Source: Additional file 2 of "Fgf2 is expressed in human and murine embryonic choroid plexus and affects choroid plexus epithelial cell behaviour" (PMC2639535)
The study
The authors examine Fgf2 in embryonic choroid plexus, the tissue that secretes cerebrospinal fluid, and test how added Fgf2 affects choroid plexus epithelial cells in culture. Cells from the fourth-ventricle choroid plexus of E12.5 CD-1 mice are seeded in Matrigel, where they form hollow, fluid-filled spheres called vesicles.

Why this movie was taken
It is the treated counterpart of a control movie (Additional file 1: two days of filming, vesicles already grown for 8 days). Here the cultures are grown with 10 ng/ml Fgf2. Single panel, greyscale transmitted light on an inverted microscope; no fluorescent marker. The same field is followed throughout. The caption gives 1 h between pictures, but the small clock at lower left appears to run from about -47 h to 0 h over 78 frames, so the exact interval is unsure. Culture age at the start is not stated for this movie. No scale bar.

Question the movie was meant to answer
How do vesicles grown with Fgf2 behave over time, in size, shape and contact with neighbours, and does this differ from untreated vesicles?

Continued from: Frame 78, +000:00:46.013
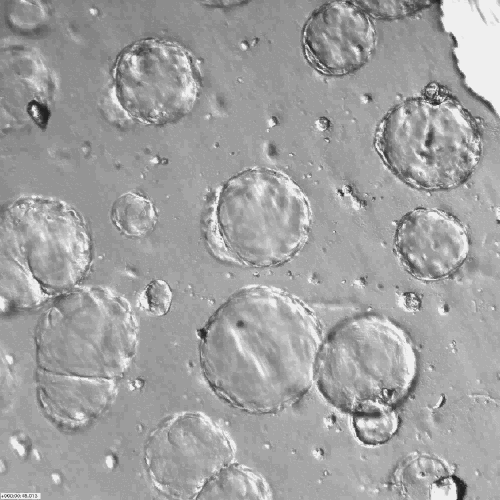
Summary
Choroid plexus epithelial cells enclose fluid-filled lumens. Ion transport probably draws water inward, while the wall and its junctions retain it; polarity and flux are not visible here. Over about 47 h, vesicles filled gradually and emptied abruptly, mostly on separate schedules. The bottom vesicle and the lower pair member shrank by about -45 h and the central vesicle between -45 and -44 h, and all later re-expanded. By -26 h filling dominated. The upper-left vesicle fell to about half its volume or less between -16 and -13 h and then refilled; the right-hand vesicle fell to about a quarter between -14 and -11 h and partly refilled. The upper-right, central and small oval vesicles all lost fluid between -4 and -3 h, shortly after a slight shift of the whole gel, so those three may share a trigger. Walls wrinkled or thickened on deflation and smoothed on refilling, as expected if local breaks reseal, although no breach was seen. Most large vesicles nevertheless ended bigger. Growth pressed neighbours together, and the pair formed a broad, nearly straight partition by -5 h that persisted at 0 h. After the clock reset the file shows a second focal plane of the same hours, not new behaviour; it confirms the volume cycles at another depth.

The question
The movie partly answers it. Between -47 and 0 h the large lower and out-of-focus vesicles more than doubled in volume, if spherical, the bottom vesicle gained about 1.8-fold, and the upper pair member four- to fivefold. The right-hand vesicle ended near its starting size. Vesicles stayed mostly round, wrinkling during leaks and flattening where crowded. Contacts increased: by -2 h the pair was broadly joined, its upper member met the left-edge vesicle, and the large lower vesicle met its neighbour, although some contacts could be overlap in depth. Walls remained at 0 h, so fusion between vesicles is not shown.

The untreated movie, also shown at two depths, has the same basic behaviour: gradual swelling, sudden deflation and refilling. Several control vesicles lost much of their volume in its first hour, the central one about 65%. Another lost nearly half near -23 h and had regained it by -1 h. Over the last 40 h or so, median volume gain was about 2.0-fold in nine control vesicles and 1.8-fold in thirteen treated ones. Drops of at least a fifth in one step affected two of the nine and seven of the thirteen. One field each, with the treated culture's starting age unstated, cannot establish a difference in leak frequency or growth. Leak and refill therefore do not require added Fgf2, and growth cannot be divided between proliferation and secretion.

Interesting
1. Leak and refill cycles differ between neighbours and occur with and without Fgf2, suggesting that each wall yields and reseals locally. Hydra spheroids behave comparably, inflating until stretch ruptures the tissue (PMC8664257). I am confident of the volume cycles, moderately confident of leakage. Fast imaging with a trapped luminal dextran and a junction reporter would test this; blocking Na+/K+-ATPase or NKCC1 should alter refilling.

2. The pair's partition is nearly straight at -2 and 0 h, although the upper member is much larger, and it is continuous in the second focal plane at 0 h even where the first plane shows it blurred. A straight wall suggests similar pressures, so size may depend on wall area or compliance as well as pressure. Confidence is moderate, because a stiff or tilted partition could also look straight. Micropressure probes, puncture of one lumen and 3D imaging would test it.

3. Some vesicles contain persistent ridges. In the central vesicle, the side compartment narrows to a crescent as the main lumen grows, suggesting separate lumens competing for space; in the left-edge vesicle the ridge fades on one side at both depths, suggesting a partition that opens. Confidence is low to moderate, since the ridges could be incomplete folds. Confocal imaging of apical markers and dye injection into one compartment would show whether they connect.

